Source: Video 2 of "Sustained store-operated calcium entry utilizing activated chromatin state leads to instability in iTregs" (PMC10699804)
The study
The authors compare mouse conventional CD4 T cells (Tconvs), thymus-derived regulatory T cells (tTregs) and regulatory T cells induced in vitro (iTregs), asking how T cell receptor signalling, calcium entry and chromatin state relate to the stability of the regulatory phenotype.

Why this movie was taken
It is one of three matching movies, one per cell type; this one shows tTregs. According to the methods, tTregs were sorted as Foxp3-RFP+ cells and rested for 1 day. They were loaded with Fluo-4 AM (green, brighter when cytosolic calcium rises) and activated with plate-bound anti-CD3 and anti-CD28 in a poly-L-lysine-coated confocal dish; non-adherent cells were flushed away. Single panel, confocal fluorescence. The caption says recording began after 50 min of activation and lasted 600 s at 10 s intervals; the methods give 20 min at 6 s, so the exact frame interval is unsure. No clock or scale bar is given; some frames in the file are repeats.

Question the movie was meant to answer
What does cytosolic calcium do over time in individual tTregs about an hour into stimulation?

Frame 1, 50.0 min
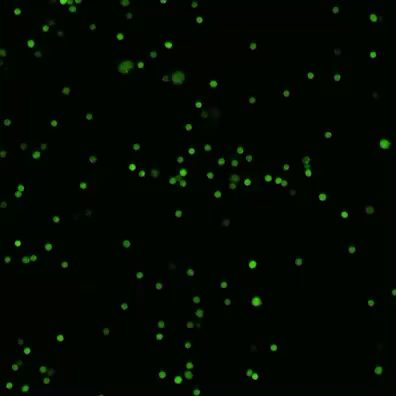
These are thymus-derived Tregs, small Foxp3⁺ lymphocytes held on a surface coated with antibodies that engage CD3 and CD28. In T cells generally, CD3 engagement activates Lck and ZAP-70, then PLCγ1. The IP3 it makes empties the ER calcium store, STIM1 senses the loss, and ORAI1 channels open in the plasma membrane. Pumps push the calcium back out, so the cytosolic level reflects the balance between entry and clearance. That level governs calcineurin and how long NFAT stays in the nucleus. The initial response has already passed unfilmed, so the movie asks whether calcium entry an hour in is sustained, pulsing or shut down.

The Tregs now lie mostly as separate, rounded cells, with a few in small contacts, and show no obvious spreading at this resolution. Most give a moderate Fluo-4 signal, some are clearly brighter and a minority barely detectable. This could mean that individual cells are at different calcium levels, but Fluo-4 is not ratiometric, so uneven dye loading or focal height could produce the same spread. A few much larger bodies are probably enlarged or dying cells, or tight clumps. One frame cannot separate resting from raised calcium; changes within each cell will be the useful evidence.

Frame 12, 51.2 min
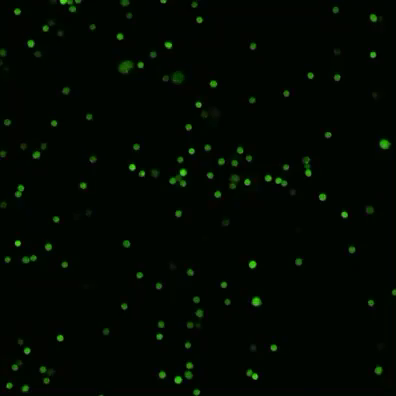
The tTregs hold their cytosolic calcium steady: individual cells keep nearly the same Fluo-4 signal throughout, and bright and dim neighbours keep their ranking, with no clear spike or collapse in any small cell. Calcium oscillations in other T cells often have periods of one to a few minutes and are unsynchronised between cells, so if most of these tTregs were pulsing strongly, some should have been caught rising or falling. The steadiness fits either a plateau, with ORAI entry matched by pump clearance, or a return to near baseline; without a pre-stimulation level, the movie cannot yet separate them.

The cells also stay in place, which could reflect a TCR stop signal or simply adhesion to antibody and poly-L-lysine.

The exception is one large, round body that gradually dims without shrinking while its neighbours do not, arguing against general bleaching. It is probably a damaged cell leaking dye, though falling calcium or a focal change is possible.

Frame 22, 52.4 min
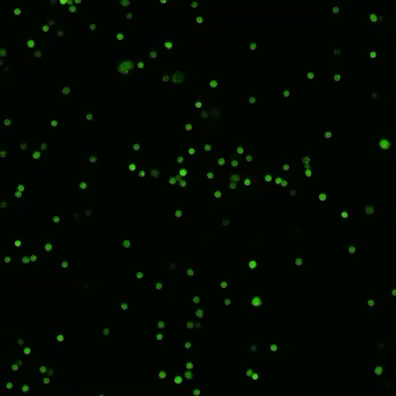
Most tTregs still hold cytosolic calcium nearly constant. Over more than two minutes by the nominal clock, nearly all the small cells stay bright, intermediate or dim, and none shows a spike. Bright cells are therefore unlikely to be at the peak of a brief calcium transient, which pumps and mitochondria would normally begin to clear within this time. Their signal more likely reflects either a lasting calcium difference or more dye. Synchronised or frequent large pulses look less likely, but slow or rare ones remain possible. Reduced TCR-evoked calcium entry has been reported in Tregs elsewhere, but this steadiness alone cannot show it here.

Two small cells drift. One Treg in a tight central cluster has brightened by about 15% since the start, in small steps, while the cells touching it have not; entry slightly ahead of clearance would do this, but so would a small focal change. An isolated, moderately bright Treg starts to dim late in the interval.

The large, round body loses about another quarter of its signal while keeping its outline, nearly as much as before. Its continued loss beside stable cells again fits dye leakage through a failing membrane, though a local focal change is possible, and it is probably not a regulated Treg response.

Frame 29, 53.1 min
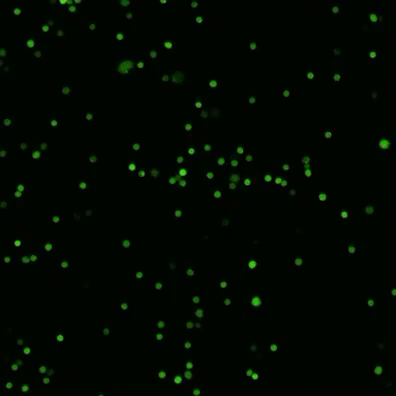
Most tTregs again show no calcium event: bright, intermediate and dim cells keep their Fluo-4 level and their positions. Because the file repeats some frames, this short interval adds only a little independent evidence of steadiness. The isolated Treg that had begun to dim loses a little more, and the bright cluster cell edges up slightly.

The dim cells are informative here. If they were resting between calcium pulses, some should eventually flare, yet none has done so clearly. A few very faint cells gain slightly at about the same moment, when the rest of the field dips by about 2%, so a small focal or image-wide change is likelier than calcium. The dim cells are probably at a lasting low calcium level, poorly loaded with dye or out of focus. Touching cells also keep their different brightness, so there is no sign that contact triggers a shared calcium change.

In T cells generally, NFAT stays nuclear only while calcium remains raised or pulses often enough, because kinases export it once calcineurin activity falls. A steady low level would therefore probably favour NFAT export, whereas a raised plateau would retain it; this movie does not report NFAT and cannot tell which applies.

The large, round body loses only about a tenth more, so its decline is slowing.

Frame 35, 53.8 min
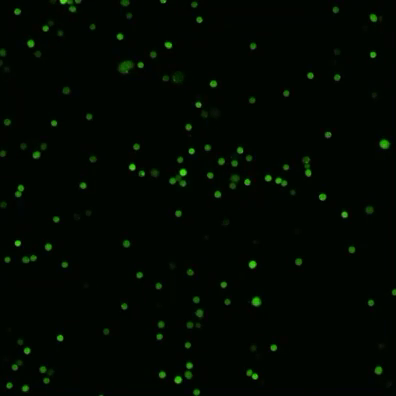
Most tTregs hold cytosolic calcium steady for a further stretch: nearly every small cell stays within frame-to-frame flicker, and bright and dim neighbours keep their ranking. Nearly four minutes by the nominal clock have now passed without a clear transient, which further weakens the idea of frequent, large calcium pulses, although the uncertain interval and repeated frames make the true observation time unsure.

One isolated Treg is a clear exception. It has been dimming smoothly since about 52 min and has now lost roughly a quarter of its signal, while the cells around it have not. A smooth, one-way fall fits leakage of dye or a slow return to low calcium better than the trough of an oscillation, and focus could contribute.

The flatness elsewhere argues against substantial dye loss or bleaching in most cells. A slow calcium rise could in principle be masked by dye loss, but the two would be unlikely to cancel in so many differently bright cells. Each of these tTregs is therefore probably at its own balance of calcium entry and clearance, whether that is low leak against basal pumping or sustained ORAI entry against faster pumping. Only a pre-stimulation level, a calcium-free step or an ionophore would tell these apart.

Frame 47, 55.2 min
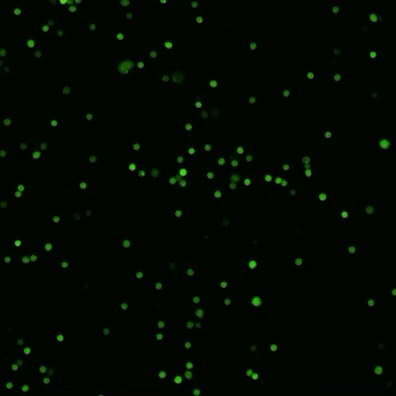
Most tTregs keep cytosolic calcium steady for another minute or more: no small cell switches from dim to bright, and typical fading is about 1%. The record now spans about five nominal minutes, long enough to make slower oscillations, with periods of a few minutes, less likely as a common behaviour. Rare single transients remain possible.

The isolated dimming Treg loses about another fifth of its signal, still smoothly and with the same outline, which fits a progressive loss of dye or calcium in that cell rather than flicker.

Signal is uneven within some cells. One small Treg beside a dimmer neighbour keeps a bright patch on one side while the whole cell has dimmed by roughly a fifth since the start. A local calcium release through IP3 receptors or a brief influx would normally spread and be buffered within seconds, so this lasting patch is more likely dye trapped in an organelle, or thicker cytoplasm beside the nucleus, than a calcium microdomain. Some of the brightness differences between cells could likewise reflect dye distribution.

The large, irregular body keeps its outline, with no sign of rupture or a calcium surge.

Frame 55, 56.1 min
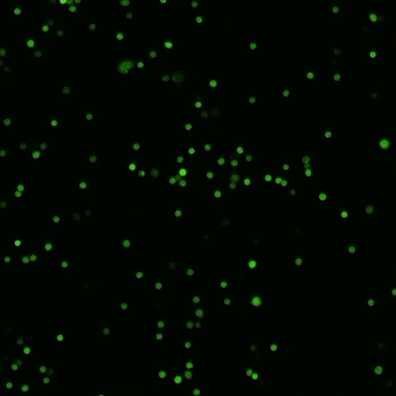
Most tTregs show no calcium event over this further nominal minute: small cells keep their Fluo-4 level to within a few per cent and stay in place, including those packed closely together. The isolated dimming Treg and the Treg with the bright patch each lose about another tenth, without recovering. Most cells are only moderately bright, so they should have room to show a rise. The lack of flares among them is therefore unlikely to be only a detection ceiling, though the brightest cells could hide a small increase.

The cells also stay round, with no clear spreading or crawling. T cells on anti-CD3 surfaces generally spread within minutes through actin remodelling and may contract again later. The roundness could therefore mean that these Tregs are past that phase, or that some are held mainly by poly-L-lysine with little CD3 engagement. In the second case, a quiet calcium signal would reflect weak stimulation rather than a Treg-specific brake on calcium entry. The movie cannot separate these, so comparison with Tconvs under matched conditions matters.

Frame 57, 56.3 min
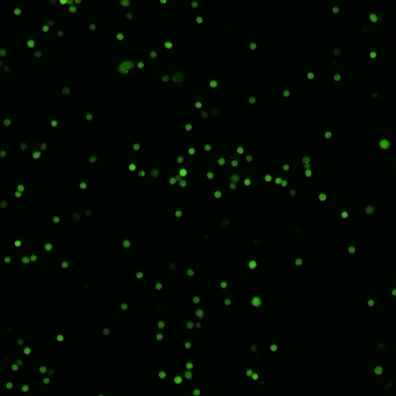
The tTregs show no calcium change over this short nominal interval: bright, moderate and dim cells keep their Fluo-4 levels, including neighbours in contact. The whole field shifts together very slightly, so this is stage drift rather than crawling.

About ten seconds is long enough for the rising phase of a store-release spike, which in T cells generally takes seconds to tens of seconds, but too short to test a slow plateau or decline. This stretch therefore adds only that no cell was caught starting a sharp rise, and repeated frames may make even that evidence thinner. Calcium entry and clearance probably remain balanced in each cell, at a level the movie cannot calibrate.

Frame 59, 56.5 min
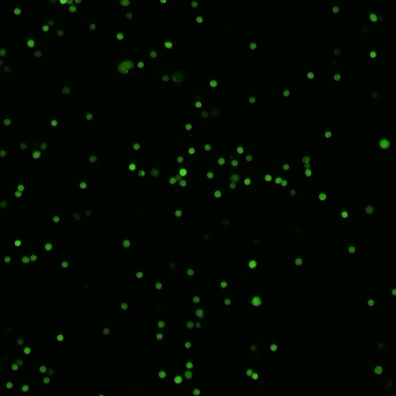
The tTregs show no calcium change over this step. Bright, moderate and dim cells all keep their Fluo-4 level, including the tight group with one very bright cell touching dimmer neighbours, and the only shared motion is another very slight drift of the whole field.

With well over a hundred cells in view, even a brief interval samples many cells at once. If a sizeable fraction were pulsing every minute or two, a few would probably be caught mid-rise or mid-fall in any ten seconds, and none clearly is. That adds modestly to the case against common, large oscillations, provided these two frames are truly separate time points. It does not show whether the steady level is a TCR-driven plateau or close to rest.

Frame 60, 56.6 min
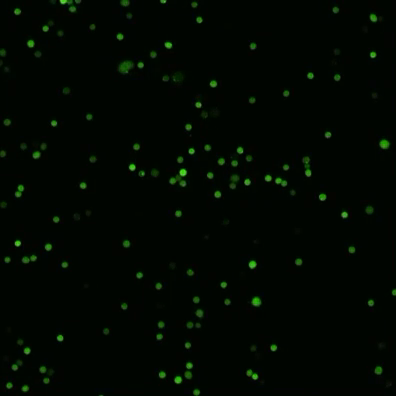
The tTregs again hold cytosolic calcium steady. No small cell flares or fades beyond flicker, and the brightest cell in the tight cluster and its dimmer partners keep the same contrast. The whole field has moved by a trace, with the spacing between cells unchanged, so the Tregs themselves have not crawled. That shared shift also suggests this is a genuinely new time point rather than a repeated frame, which makes the lack of change real, if brief, evidence.

The small Treg with a bright patch keeps it in the same place within the cell, which further supports trapped dye or cell structure over a local calcium release.

Calcium entry and clearance therefore probably remain matched in each cell over these few seconds. The interval is too short to reveal a slow decline, and still does not tell a sustained plateau from near-resting calcium.

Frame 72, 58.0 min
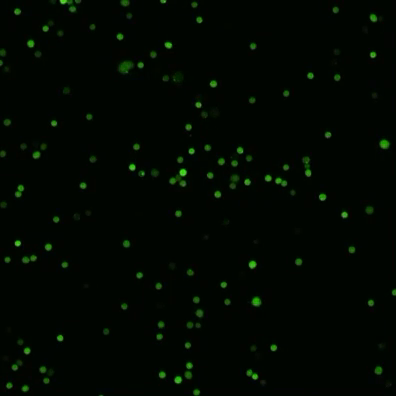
Most tTregs still hold cytosolic calcium steady, but one previously dim cell at the field's edge now brightens strongly, the first clear candidate for a real calcium rise. It stays faint for most of the interval, then roughly triples its signal in a single step near 57.8 min, reaching the level of ordinary moderate cells while its neighbours do not change. It has begun to ease only slightly since. Such a fast, solitary rise fits store release followed by ORAI entry. The cell is cut by the field edge, but its visible outline does not widen and the field does not shift at the step, so sliding into view is unlikely; a jump in focus confined to this cell cannot be excluded. If it is calcium, this cell had dye but low calcium beforehand, so the earlier suggestion that dim cells do not flare needs softening: at least one may have been quiet and responsive. Whether the signal falls back would separate a pulse from a lasting rise.

Elsewhere, the isolated Treg that has been dimming for several minutes loses about another fifth and is now faint, probably through dye loss, falling calcium or focus. One faint cell brightens by about a fifth, slowly. Rare, unsynchronised events now look possible against a mostly flat population.

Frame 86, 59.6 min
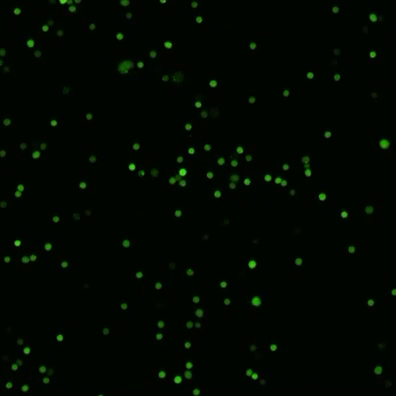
The edge tTreg that brightened now falls back: it has lost more than half of its rise over about a minute and a half but remains above its earlier faint level. A sudden step followed by a gradual fall, without a change of outline, is the shape of a calcium transient, with ORAI entry or store release raising calcium and pumps then clearing it more slowly. It speaks against a one-time shift into view and against a fixed new plateau, though a focal change in this one cell remains possible.

The isolated dim Treg continues to fade, to a faint, grainy remnant of about the same outline. Pumps clearing calcium would probably dim the cytosol more evenly and settle at a resting level, so cytosolic dye loss that leaves dye in organelles seems more likely, though focus could contribute. The small Treg with the bright patch also dims, by about a sixth, while the patch stays visible, which fits the same kind of loss at an earlier stage.

Most other small Tregs stay flat to within a few per cent, from the bright cluster cell to its dimmer partners. Calcium entry and clearance therefore still look balanced in most cells, with changes confined to rare individuals.

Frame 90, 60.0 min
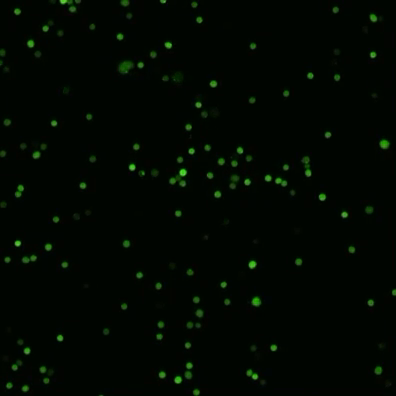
The tTregs finish the recording with cytosolic calcium still flat: bright, moderate and dim cells keep nearly the same Fluo-4 level over these last nominal seconds, and the only shared motion is a trace of shift of the whole field. The edge tTreg that brightened and partly fell back now holds at an intermediate level, still above where it began, so its calcium, if that is what rose, has not fully cleared. The isolated faded Treg remains a faint, grainy remnant with no recovery, so it was probably not in the trough of a calcium oscillation.

Across about ten nominal minutes, then, most tTregs about an hour into stimulation show no large calcium pulses, and the few changes are solitary. Calcium entry and clearance are probably balanced in each cell. If that balance lies near rest, it would fit weak TCR-evoked entry and little NFAT retention. If it is a raised plateau, it would mean the opposite. Deciding between them needs a baseline or calibration, and the matched Tconv and iTreg movies would show whether the flatness is particular to tTregs.

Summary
In T cells generally, CD3 engagement empties the ER calcium store and STIM1 opens ORAI1, while pumps clear calcium. The resulting cytosolic level sets calcineurin activity and NFAT retention. Here, about an hour into stimulation, most tTregs kept a steady Fluo-4 signal from 50.0 to 60.0 min (nominal). About nine in ten measurable cells ended within 20% of their start, bright and dim cells largely kept their ranking, and no common or synchronised pulsing appeared. The typical cell drifted down by about 8%, which bleaching or dye loss could explain. The cells stayed round and in place.

Exceptions were few and separate. A large round body dimmed mostly before 53.1 min. One isolated Treg faded smoothly from about 52 min to a grainy remnant. Another lost nearly half its signal while keeping a bright patch. A Treg in a tight cluster brightened by about a fifth over the first minutes, then levelled off. A cell cut by the field edge roughly tripled in one step near 57.8 min, then lost more than half of that rise by 59.6 min.

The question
Cytosolic calcium in individual tTregs looks mostly flat: large, frequent oscillations were not common in this window. The matched movies make this a real contrast. One search for a rise of over 25% that then falls at least halfway back found none among 112 tTregs away from the field edge, but 46 of 108 Tconvs and 17 of 135 iTregs, so recordings of this kind can capture pulses. The edge cell is the only clear pulse-like event here. Many Tconvs pulse while also round, so roundness alone need not mean a cell is unstimulated. In other work, T cells including iTregs oscillate asynchronously on anti-CD3/CD28, with some cells not responding (PMC5747524).

The movie does not show whether the flat level is near rest or a raised plateau, because it lacks a baseline, calibration and the first 50 min. Small or brief pulses could be missed, and the uncertain interval, with about one frame in five repeated, leaves timing loose. One field per cell type does not prove a tTreg-specific brake.

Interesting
1. Lasting differences between neighbours. Even touching tTregs keep different signals. This could mean individual calcium set points, from differing ORAI or pump activity, or unequal dye loading. The persistence is clear, the cause is not. A ratiometric dye, with ionomycin and EGTA calibration, would separate them.

2. Cells losing diffuse signal but keeping patches. The faded Treg and the patchy Treg could be losing membrane integrity, with dye left in organelles, possibly through activation-induced death. The change is fairly sure, but death is a guess, since focus or falling calcium could contribute. A viability dye, annexin V, and a calcium-insensitive cytosolic dye would test this.

3. A solitary pulse-like event at the field edge. A sudden rise and slower, partial fall in a previously quiet cell fits store release and ORAI entry followed by pump clearance. Its outline and the field did not move, so sliding into view is unlikely; confidence is moderate because only part of the cell is seen and focus could differ. Wider fields, z-stacks and a second volume dye would check it; an ORAI blocker would test whether such rises need calcium entry.

